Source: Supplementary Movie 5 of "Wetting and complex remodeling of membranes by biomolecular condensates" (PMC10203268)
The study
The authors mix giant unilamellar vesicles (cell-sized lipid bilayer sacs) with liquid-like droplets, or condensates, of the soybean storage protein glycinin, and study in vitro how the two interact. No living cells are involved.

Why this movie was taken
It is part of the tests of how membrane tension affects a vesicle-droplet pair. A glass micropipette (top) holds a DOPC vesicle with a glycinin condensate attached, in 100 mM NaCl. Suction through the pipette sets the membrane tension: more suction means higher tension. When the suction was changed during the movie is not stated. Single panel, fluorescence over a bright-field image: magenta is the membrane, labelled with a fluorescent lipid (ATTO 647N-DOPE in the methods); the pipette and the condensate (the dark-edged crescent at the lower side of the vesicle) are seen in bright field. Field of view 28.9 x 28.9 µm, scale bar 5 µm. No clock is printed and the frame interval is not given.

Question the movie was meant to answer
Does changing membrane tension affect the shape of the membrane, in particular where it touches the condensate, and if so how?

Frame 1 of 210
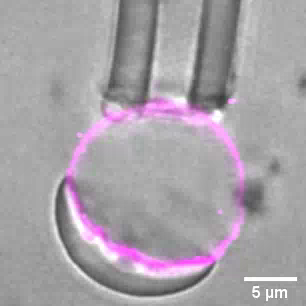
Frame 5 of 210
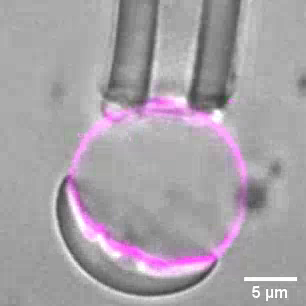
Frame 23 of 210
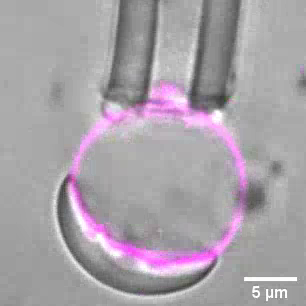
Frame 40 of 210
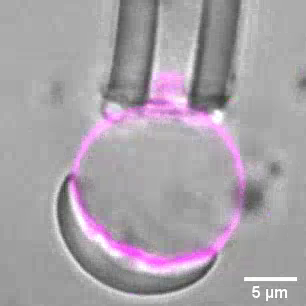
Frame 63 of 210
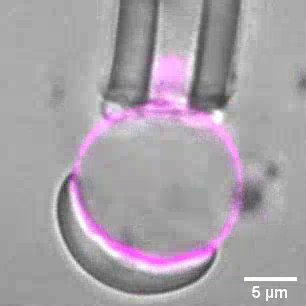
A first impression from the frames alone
Static contact folds flatten in the same steps in which the pipette takes up membrane. Seen: the contact membrane is bumpy in frames 1-16 and a recognisable knob stays in place. The bumps fade mainly in frames 23-63, in the same bursts as the tongue advances, and the interface stays smooth to frame 210. Inference: adhesion to the condensate stores excess bilayer area as folds, and tension retrieves it. The folds keep the same shape before the pull, which argues against free thermal undulation, but the frame interval is unknown. Simple deflation would lengthen the tongue but should not flatten the folds.

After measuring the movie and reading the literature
Pipette suction irons out membrane folds under droplet
As a pipette pulls membrane from a vesicle, the fixed wrinkles where it touches a protein droplet stay unchanged at first and then smooth out, which the source paper already reports as the effect of higher membrane tension.

What cannot be shown comes first. The first reader's 'same steps' is not decidable here. Most pixels in the tongue and contact repeat exactly from frame to frame, and when I simulated such holding, locked and unlocked curves could not be told apart. The movie also carries no suction log, no release and no condensate-free control, so it cannot prove the cause on its own.

The rest is mostly real and is the published point of this movie. A vesicle carrying a glycinin droplet is drawn into a pipette. At the start the membrane against the droplet is bumpy; by the end it is smooth. In this one vesicle, contact roughness drops from 90 to 37 nm by the membrane label and from 165 to 63 nm by the bright-field edge, while the free membrane shows no comparable fall. Excess contour length falls from about 1% to 0.2%, and from 2.3% to 0.3%. Blurring early frames to the late softness, or moving the analysis centre, does not produce this. One arc of the contact, at the upper left, did not change.

The early folds hold their shape, with correlation of at least 0.93 through frame 28. Movie 4 gives the cleaner case, with ruffles unchanged for about 103 s.

The folds do not flatten from the start of uptake. The tongue reaches roughly 1-3 µm with the folds untouched; flattening begins around frames 21-27 and ends around 78-87 by the contours, later by lobe contrast, and the tongue then creeps on to 6.75 µm.

The interpretation, that adhesion stores area as folds and tension takes it back, is supported mainly by the paper. Fig. 8b shows apparently the same vesicle smooth under suction and ruffled after release; Fig. 1d,e draws the same cycle. The text gives a threshold of 1.0±0.2 mN/m (n=5), says ruffles return within a minute and do not fluctuate, and estimates about 50 µm² that a pipette can pull out. My rough tongue-wall gain, about 40 µm², is of that order (inference). Deflation as the cause runs against the paper's finding that it increases ruffling.

What is left beyond the paper is a per-frame curve and the delay before flattening, which the stated threshold would predict. Searches found no independent report of suction smoothing condensate ruffles; a later paper cites this one for it.

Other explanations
(1) Focus, blur or drift hides the folds, about 3%. For: rim moves 4.9 px and softens about 15%. Against: matched blur and centre shifts do not reproduce the fall; pipette stays sharp. A true change of optical section within the contact is not excluded by blurring alone; the paper's reversal argues against it. (2) Deflation/volume loss alone, about 2%. Against: the paper finds deflation enhances ruffling (Fig. 8a). (3) Free thermal undulation suppressed by tension, about 2%. Against: fold shape holds for 28 frames and Movie 4 folds for about 103 s; frame interval here unknown. (4) Compression makes the apparent bursts: about 70% for the bursts, not for the smoothing.

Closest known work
Nearest: PMC10203268 (opened; the source): same effect, same movie, same explanation, plus reversal and threshold; left as new: only the frame-by-frame curve and the delay. PMC11926106 (opened at passages): restates that ruffling depends on excess area and is modulated by tension, citing the source; no aspiration of ruffles in the passages read. PMC11187966 (opened at passages): excess area taken up by condensate adhesion, driven by light not suction. PMC9965763 (opened at passages): theory review; no ruffle passage returned. PMC6465328 (opened at passages): nothing on aspiration returned. The source text cites tube retraction in ATPS vesicles at 20-100 uN/m (not opened).

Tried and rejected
Step coupling between tongue and roughness: no power once compression holds are simulated; my first reading of it as evidence against lock-step is withdrawn. Residual fold memory: membrane channel only, not claimed. Blur and polar-centre drift as causes: tested, do not reproduce the smoothing. Unchanged-pixel test: strong block skipping.

